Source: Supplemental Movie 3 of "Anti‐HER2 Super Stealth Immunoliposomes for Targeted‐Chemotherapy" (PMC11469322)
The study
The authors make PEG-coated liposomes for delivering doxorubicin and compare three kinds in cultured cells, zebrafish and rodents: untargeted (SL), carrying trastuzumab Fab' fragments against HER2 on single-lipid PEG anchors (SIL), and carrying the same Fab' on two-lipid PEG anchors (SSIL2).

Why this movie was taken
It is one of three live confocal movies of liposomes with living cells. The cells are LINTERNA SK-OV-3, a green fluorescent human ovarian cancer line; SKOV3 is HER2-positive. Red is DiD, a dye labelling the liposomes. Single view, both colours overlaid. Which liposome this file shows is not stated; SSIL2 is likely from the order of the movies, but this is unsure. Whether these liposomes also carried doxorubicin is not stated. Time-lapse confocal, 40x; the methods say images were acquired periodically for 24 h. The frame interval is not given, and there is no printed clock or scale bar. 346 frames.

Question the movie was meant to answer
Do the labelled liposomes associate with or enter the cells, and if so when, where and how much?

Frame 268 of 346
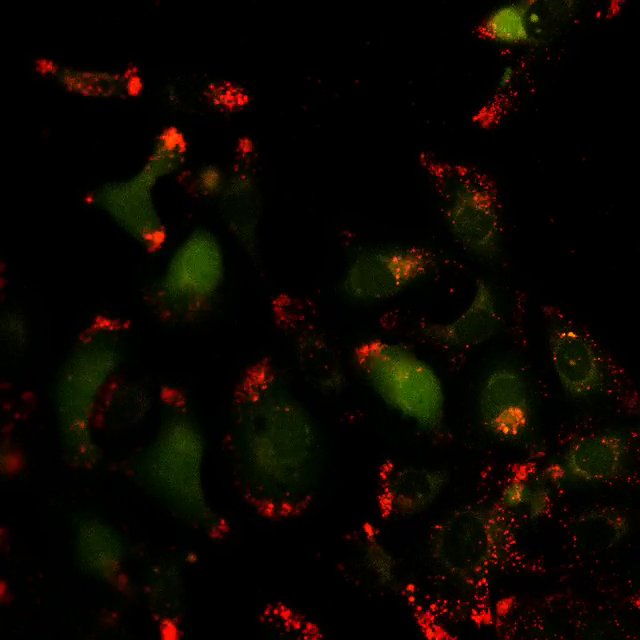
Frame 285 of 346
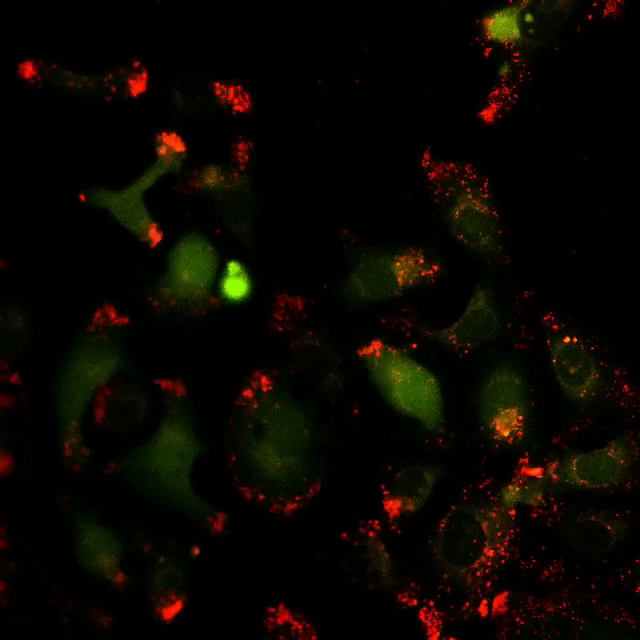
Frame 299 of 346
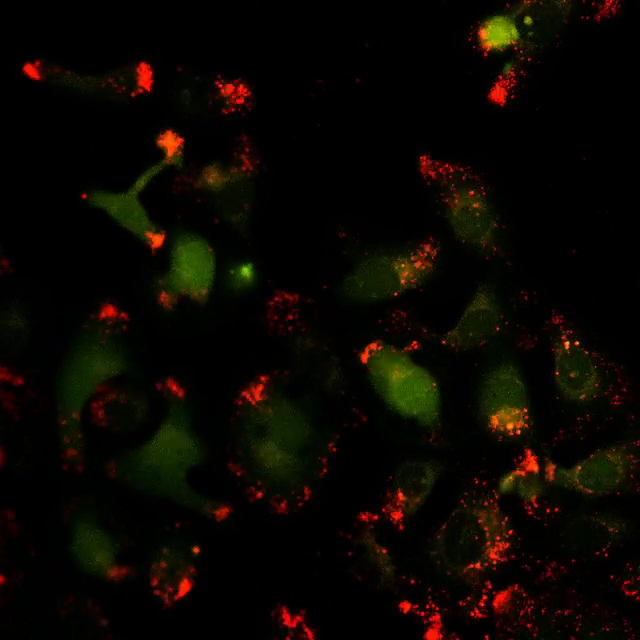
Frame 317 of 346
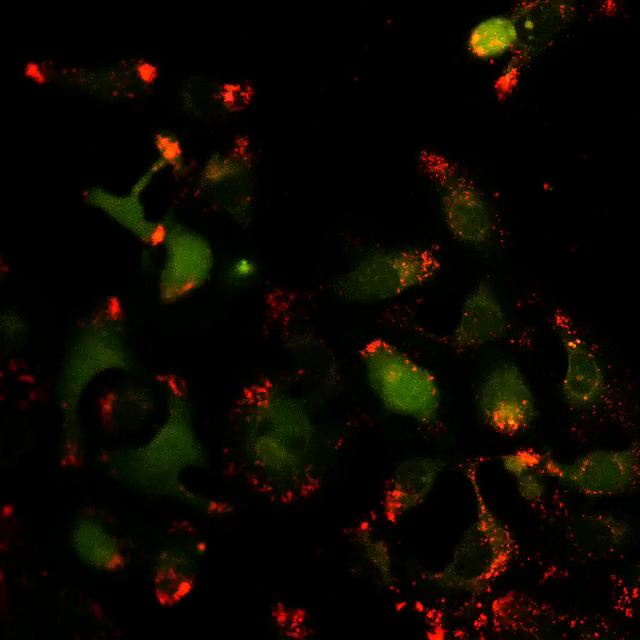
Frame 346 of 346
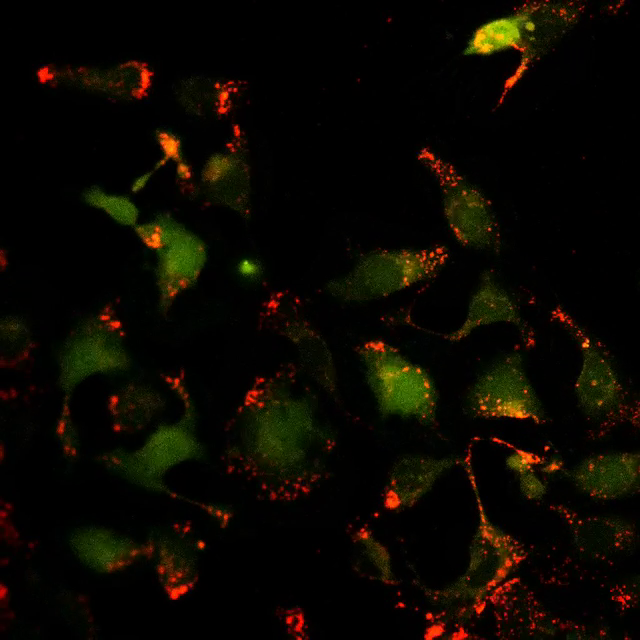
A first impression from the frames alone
Many cells retract to arcs and beaded threads at about the same time late in the movie. Seen: within roughly the last 50 frames the triangular cell's arm thins and parts, the large dim cell narrows to a strand, the upper neighbour's process becomes a tapered spike, a central dim cell forms concave edges with a beaded thread, and many cell bodies brighten and sharpen. The notes treat these one by one. Their near-coincidence suggests a field-wide cause. Inference: rising contractility or failing adhesion from delayed liposome or drug effects, phototoxicity, or medium change. A focus shift would explain the sharpening but not the parted arm.

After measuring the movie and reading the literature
Some cells thin into threads with every liposome
Late in a 23-hour recording a minority of ovarian cancer cells pull in to concave edges and thin threads, and this also happens, within about two and a half hours, in both of the paper's other movies although liposome signal differs about 47-fold, so a cause shared by the cultures is likelier than the targeted liposomes, but no liposome-free field exists to test it.

What the claim most needs, a liposome-free or unilluminated field, does not exist among the published movies, so the cause is untested. Two tests went against the first reader: total cell area in Movie 3 is flat, and the share of cell signal lost per 20 frames is no higher late in any of three movies. By eye only about 6-7 of 24 cells in Movie 3 form new arcs or threads, so this is a minority of cells, not the field.

The shape change itself is real. The triangular cell's arm thins from 20 to about 7 pixels and parts; the lower-right cell withdraws to a 4-pixel strand and its vacated ground loses red and green signal. Green thin-ridge length breaks upward near frame 284, and still does so at 280-288 after brightness is equalised, the image is blurred, or the threshold is raised. Focus or brightening alone therefore explains it poorly. Brightening is a weak witness, because debris in Movie 1 brightens too.

The companion movies matter most. Both carry a clock of four minutes per frame ending at 23:00. Arcs and threads appear late in both: a Movie 2 neck narrows from 27 to 5 pixels and a Movie 1 process from 25 to 7. All 3 of 3 movies show the upward break, in roughly 17 of 81 cells by approximate count. Red-dominant area is 6.6%, 1.3% and 0.14% in Movies 3, 2 and 1, yet the order of breaks is 3, 1, 2. Breaks are spread over up to 40 frames, and those of Movies 3 and 2 do not overlap, which argues against one sudden event. A jump at frame 17 in all three suggests one run, but intensity residuals do not link Movie 3 to the others.

My inference, about 60%, is a gradual cause common to the cultures: worsening medium or environment, accumulated light, or both. Shape change declines steadily in all three movies beforehand, though crowding could contribute. A generic liposome, dye or drug effect, and ordinary retraction by slowing cells, remain possible. Contractility against failing adhesion cannot be told apart.

The paper uses the movies only to say SSIL2 interacts fastest and most effectively; the passages, Figs 2, 3 and 5 and the supplement viewed do not mention retraction. Evaporation and phototoxicity are known hazards of long imaging. The practical message is modest: threads in the last hours of these movies should not be read as an effect of targeting.

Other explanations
1. HER2-targeted liposome or Fab' effect as the main cause, about 8%. For: Movie 3 has most red and breaks first. Against: Movie 1, near background in red, does the same and breaks before Movie 2.
2. Generic effect of liposome, DiD or carried doxorubicin in all wells, about 15%. For: every well had liposomes; drug loading in these movies is unstated. Against: similar outcome over about 47-fold in bound label; SL-DXR is much weaker on SKOV3 (Fig. 2A); stated release under 1% in 16 h.
3. Focus drift as the whole explanation, about 5%, though it may contribute to brightening. For: debris brightens in Movie 1; fine texture rises late in Movies 1 and 3. Against: the break survives brightness scaling and blur; an arm parts, a process buckles and a pocket empties; debris sharpness has no consistent trend.
4. Ordinary independent retraction by cells that are crowded or slowing, about 12%. For: minority of cells, staggered breaks, no late rise in loss. Against: a late upward break in 3 of 3 movies.
Light, evaporation, pH and temperature sit inside the best explanation and cannot be separated here.

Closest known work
Nearest opened: PMC10858865, which says uncontrolled long imaging risks pH rise and evaporation-driven hyperosmolarity. Same general hazard; the passages read show no arcs or threads.
PMC11567556 (opened): lists blebbing, vacuoles, mitotic delay and abnormal motility as phototoxicity signs. Loss of motility is similar; organoids, no threads in the passages read.
PMC10363123 (opened): hyperosmotic medium shrinks N2a cells and raises eGFP intensity about 1.45-fold. Abrupt, no threads in the passages read; our brightening is partly optical.
PMC3522597 (not opened, abstract only): CD82 expression leaves elongated tails; genetic cause.
Left as new: only the specific description of late thread formation in these three movies. Nine literature searches found no report of it, which is a limited search of the open literature.

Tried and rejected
- Fine-texture correlation between movies (0.61-0.66) looked like proof of one run; autocorrelation showed the same periodic pattern in each movie, likely video compression. Dropped. Intensity residuals correlate only between Movies 1 and 2 (0.34; main with others 0.00 and -0.07), which does not support one run for Movie 3.
- Red+green ridge length rises through all of Movie 3 as red accumulates; replaced by green only, then checked with brightness scaling, blur and a higher threshold.
- Fixed-threshold green area follows brightness; cannot test retraction.
- Movie 1 upper-right arm width: scan caught another structure; not used, leaving 5 of 6 scans. These 5 were chosen because they visibly thin, so they are examples, not a rate.
- Lower-right strand before frame 281 tracks scattered red dots; not used.
- Area: flat in Movie 3, rises in Movie 2, falls in Movie 1 after about frame 285. Not consistent with a common area loss.
- Whole-field loss: no late rise in any of 3 movies. These measures do register the large early cell exchange, so they are not blind to shape change, but they are insensitive to thin threads.
- Full per-cell segmentation was not done; cell counts are by eye.

